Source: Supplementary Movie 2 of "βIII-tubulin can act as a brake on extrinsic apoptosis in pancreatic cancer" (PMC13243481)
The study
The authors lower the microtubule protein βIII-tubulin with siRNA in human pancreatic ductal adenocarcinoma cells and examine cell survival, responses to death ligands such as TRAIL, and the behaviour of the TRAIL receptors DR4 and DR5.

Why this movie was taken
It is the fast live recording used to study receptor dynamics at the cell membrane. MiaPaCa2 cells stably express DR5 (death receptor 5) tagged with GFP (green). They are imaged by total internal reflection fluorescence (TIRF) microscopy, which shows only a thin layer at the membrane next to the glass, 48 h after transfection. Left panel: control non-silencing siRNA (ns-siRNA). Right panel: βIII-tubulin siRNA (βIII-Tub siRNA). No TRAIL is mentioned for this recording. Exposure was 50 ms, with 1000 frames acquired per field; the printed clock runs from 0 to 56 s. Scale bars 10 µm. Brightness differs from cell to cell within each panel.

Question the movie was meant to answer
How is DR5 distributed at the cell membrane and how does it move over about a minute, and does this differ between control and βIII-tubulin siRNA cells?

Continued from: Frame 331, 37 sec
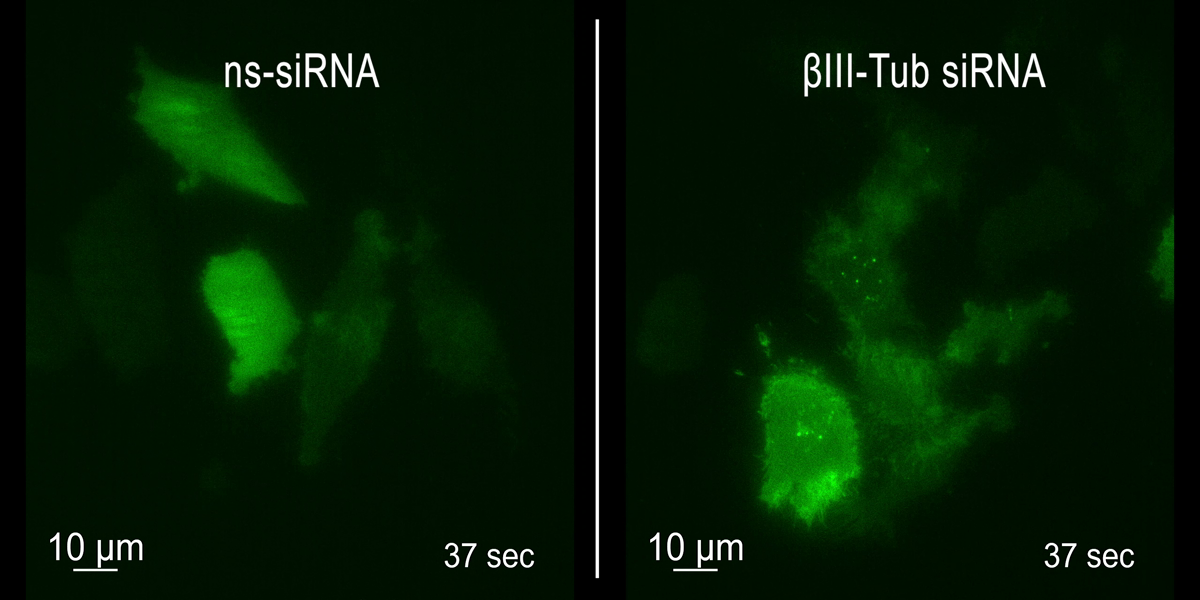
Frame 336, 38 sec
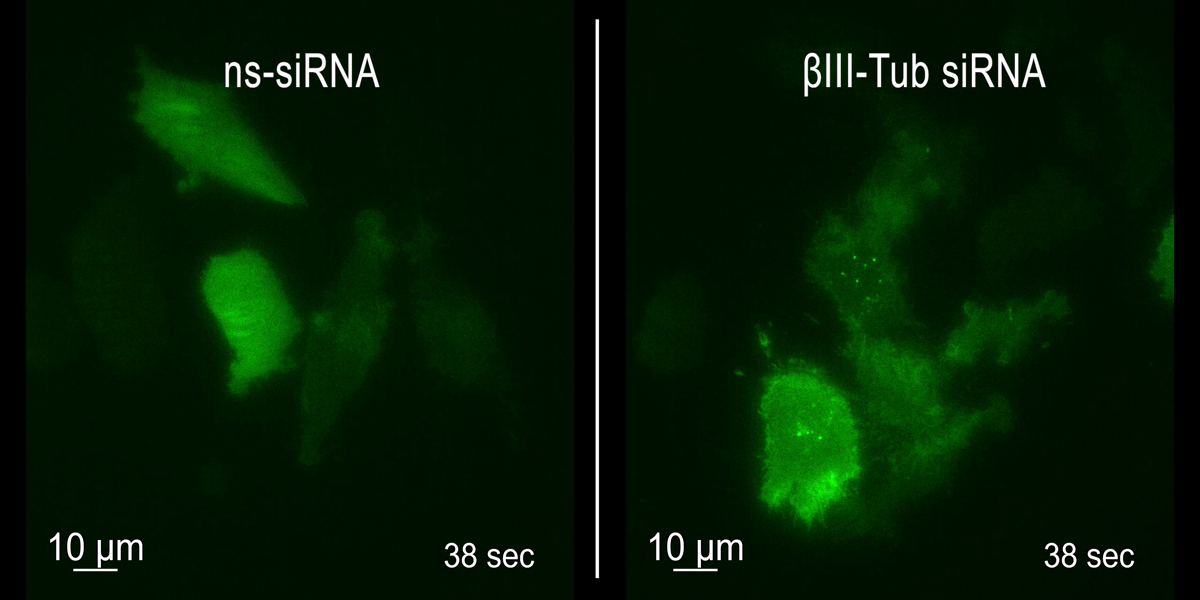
DR5 puncta in both knockdown cells hold their places over this half second. In the brightest cell the trio and the small spots above it stay within about 0.3 µm. The brightened far-side member keeps its gain and remains clearly separate from its partner. In the moderately dim cell the clear puncta also stay within about 0.2 µm, apart from a faint one low in the group that shifts or is replaced. The change there is in strength: the punctum that has just appeared near the top brightens a little further. Such brightening without travel fits DR5 gathering at a site or a carrier settling toward the membrane.

Control cells dim by about 4–5% in this step while the knockdown cells brighten by about as much. An even, one-step change of opposite sign in the two fields is a fluctuation of illumination or display, not DR5 leaving or reaching the membrane. Faint parallel bands persist within the control cells' diffuse DR5; their similar orientation in neighbouring cells suggests TIRF interference fringes rather than receptor tracks. No control punctum visibly moves.

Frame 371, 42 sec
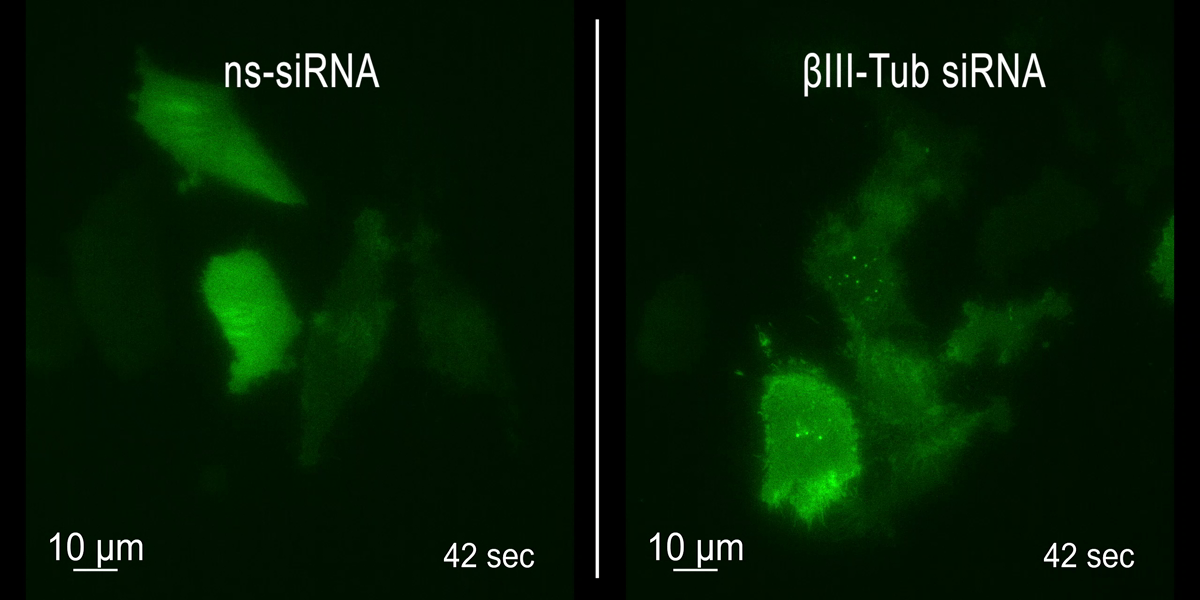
DR5 in the brightest knockdown cell stays at its three held sites over nearly four seconds. The neighbour-side member and the far-side two keep their places, and the far-side gap remains about 1.6–2.1 µm, so they continue as separate structures. Fainter puncta above them near the neighbour-side flank are largely lost, as if carriers left the TIRF layer, although bleaching could hide the dimmest.

In the moderately dim cell, one upper punctum holds and strengthens while the one that appeared near it at about 37 s fades to less than half. A flank-side punctum creeps about 1 µm and a new one becomes distinct low in the group near 41 s. Neighbouring sites therefore gain and lose DR5 independently, which argues against a change in focus or illumination.

The lamellar row stays in place. The DR5-marked loop beside the bright cell brightens and thickens at its base and begins to push out a short side branch, so that membrane is still remodelling.

Control cells keep diffuse DR5 and fixed outlines, with no resolved punctum movement.

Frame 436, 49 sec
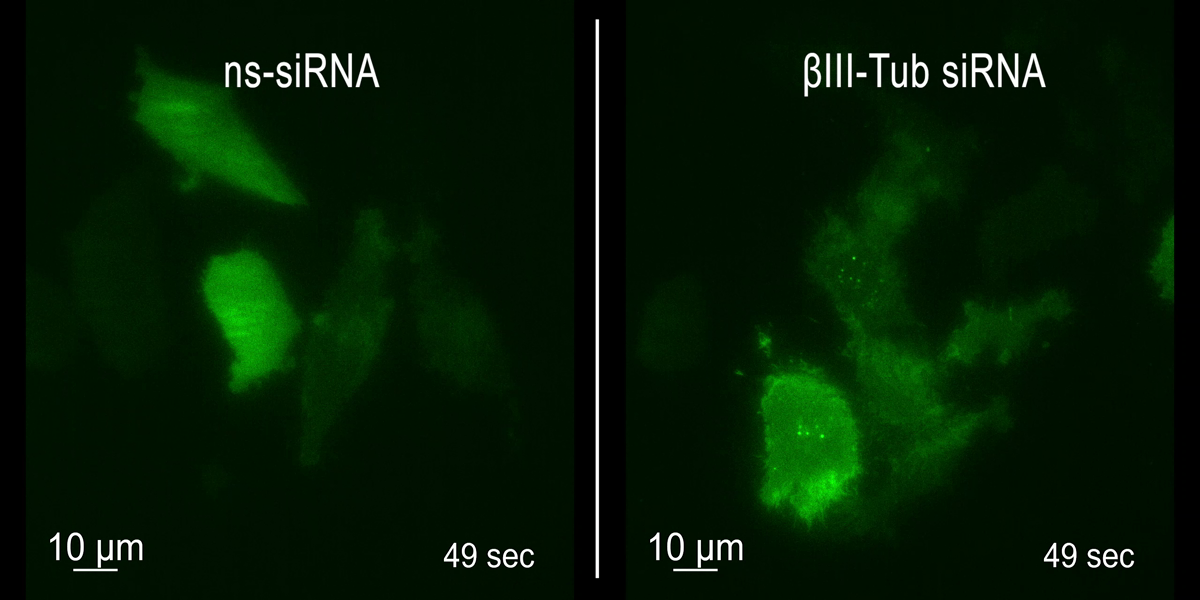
DR5 in the brightest knockdown cell settles around the stable lower trio while new puncta join beside it. The far-side two stay about 2 µm apart and the neighbour-side one moves by only about half a micrometre. Just above, a punctum appears within about half a second near 43 s and holds its place for the rest of the interval; another appears near 48 s. Near the far-side margin, a punctum rises by about 45 s and stays within about 0.7 µm. A carrier reaching the membrane and docking would look like these arrivals; local receptor clustering is also possible.

In the moderately dim cell, the top punctum stays anchored and becomes the brightest. A lower one more than doubles in brightness by 47 s, slides about 1 µm and is nearly lost by 49 s, without a visible spreading patch, so brief capture and departure from the TIRF layer is likelier than visible fusion.

The lamellar row remains in place. Control cells keep diffuse DR5 without resolved punctum movement.

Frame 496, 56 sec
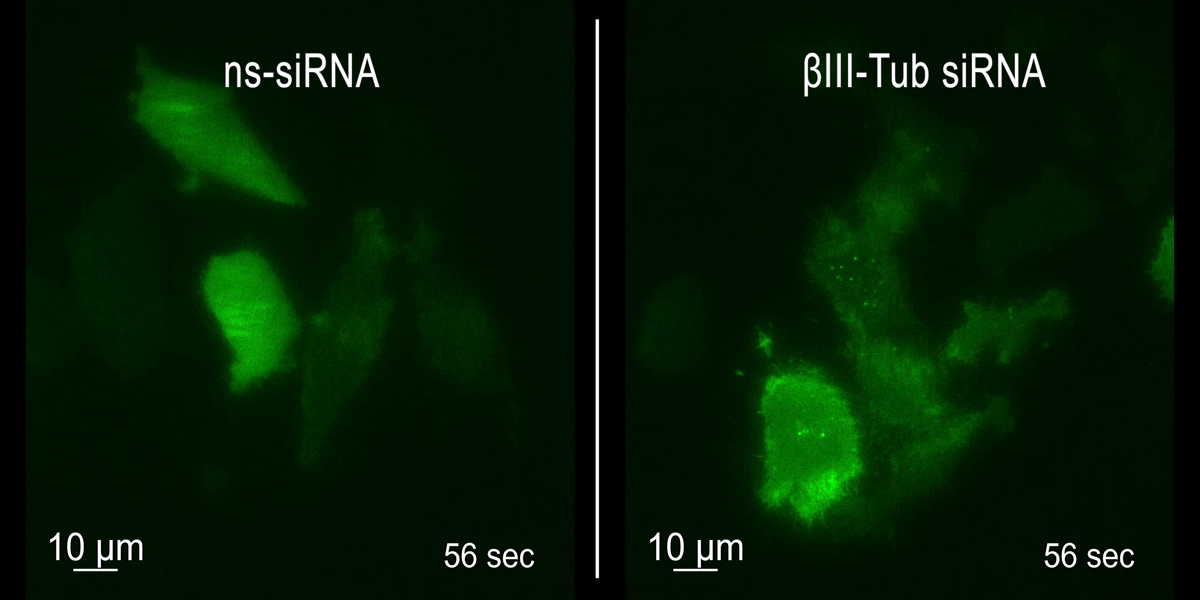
DR5 puncta in the brightest knockdown cell end the recording held at a few sites while others leave. The lower trio keeps its arrangement, its far-side pair drawing slightly closer, and by the end it has been in place since about 14 s. The two spots that had joined above it are lost by about 54 s, the older after roughly ten seconds. The one near the far-side margin holds until about 54 s, then flickers close to background and is faintly back at the end. The diffuse DR5 around them persists, so departure from the TIRF layer is likelier than general signal loss.

In the moderately dim cell, the top punctum stays put, dips to about half its brightness near 52 s and recovers, as a tethered structure shifting slightly in depth might. Puncta become more widely scattered and clearer lower down.

Control cells keep diffuse DR5. Across the minute, βIII-tubulin knockdown is associated with more DR5 in discrete, intermittently held structures, without any mentioned TRAIL. Whether these are vesicles or receptor clusters, and whether they signal, remains unresolved; no cell shows blebbing or collapse. With so few cells of differing expression, the contrast is suggestive only.

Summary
DR5 is a TRAIL receptor whose clustering can promote caspase-8 activation. In other cells it is internalised without ligand and resupplied through the secretory pathway (PMC8514705). In control cells DR5-GFP stayed mainly diffuse for the minute; the one clear small spot, in the spindle-shaped cell, held its place, weakened and recovered near 5–7 s, and was lost by about 14 s. In the βIII-tubulin siRNA field some cells also carried discrete puncta, on average about seven in the brightest cell and fourteen in the moderately dim one. Most moved little, typically 0.1–0.2 µm between images half a second apart. The changes were mainly gains and losses at individual places: in the brightest cell the main punctum was lost by 11 s, a place within about 0.6 µm of it refilled by 15 s, one punctum drifted about 2 µm between 16 and 23 s, and a lower trio held from about 14 to 56 s. The moderately dim cell also mixed held and exchanged puncta. The pattern suggests structures intermittently tethered at or near the membrane, either vesicles or receptor clusters. No visible fusion burst, blebbing or collapse occurred.

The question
The movie answers partly. Both conditions show diffuse DR5 across the basal membrane zone, but obvious puncta are concentrated in knockdown cells. Equally bright control cells show none by the same standard, so they were not simply hidden by expression level. Knockdown puncta are mostly held, with turnover over seconds and occasional slow drifts; long endosome runs at 1–2 µm/s, as in HeLa cells (PMC3167862), were not seen, but runs shorter than the half-second between images would be missed. Control puncta are too few to compare motion, and diffuse DR5 hides single-receptor diffusion. The movie therefore supports a difference in distribution, not a measured difference in mobility. The authors' legend calls the structures highly dynamic membrane clusters; this film alone cannot separate clusters from vesicles just beneath the membrane, or show signalling. In their companion 50-minute film a knockdown cell with puncta is already blebbing while two control cells are not, so a link to death is plausible. One field per condition and gradual bleaching, about a quarter of the signal in knockdown cells, limit the comparison.

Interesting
First, punctum number does not follow DR5 brightness: the moderately dim knockdown cell has the most, while bright controls have none that are clear. Because βIII-tubulin siRNA left the microtubule network intact in MiaPaCa2 cells (PMC4385848), a specific trafficking or DR5–tubulin effect may matter more than microtubule loss; DR5 binds tubulin in other cancer cells (PMC6298406). Moderate confidence; count puncta against GFP level in many cells, with siRNA-resistant βIII-tubulin as rescue.

Second, some places hold or regain DR5: the lower trio persists from about 14 s to the end, one of its sites had held an earlier punctum, and sites in the moderately dim cell empty and refill within about 1 µm (3 and 10 s; about 25 and 33 s). They may be docking or endocytic sites, or the same structures moving in depth. High confidence in the trio's persistence, moderate in reuse because puncta are crowded, low in identity; co-image clathrin, Rab5 and Rab11 with a pH-sensitive surface tag, and track after nocodazole or actin inhibition.

Third, DR5-marked fibres beside the brightest cell change from beaded (0 s) to looped (23 s) to a compact, branched form (56 s), while the nearest corner of its margin draws in by 1–2 µm, mostly by 23 s, and its sides barely move. This could be local retraction leaving DR5-bearing membrane behind. Fairly sure of the remodelling, unsure of the cause; use a membrane dye and actin and adhesion markers in both conditions.

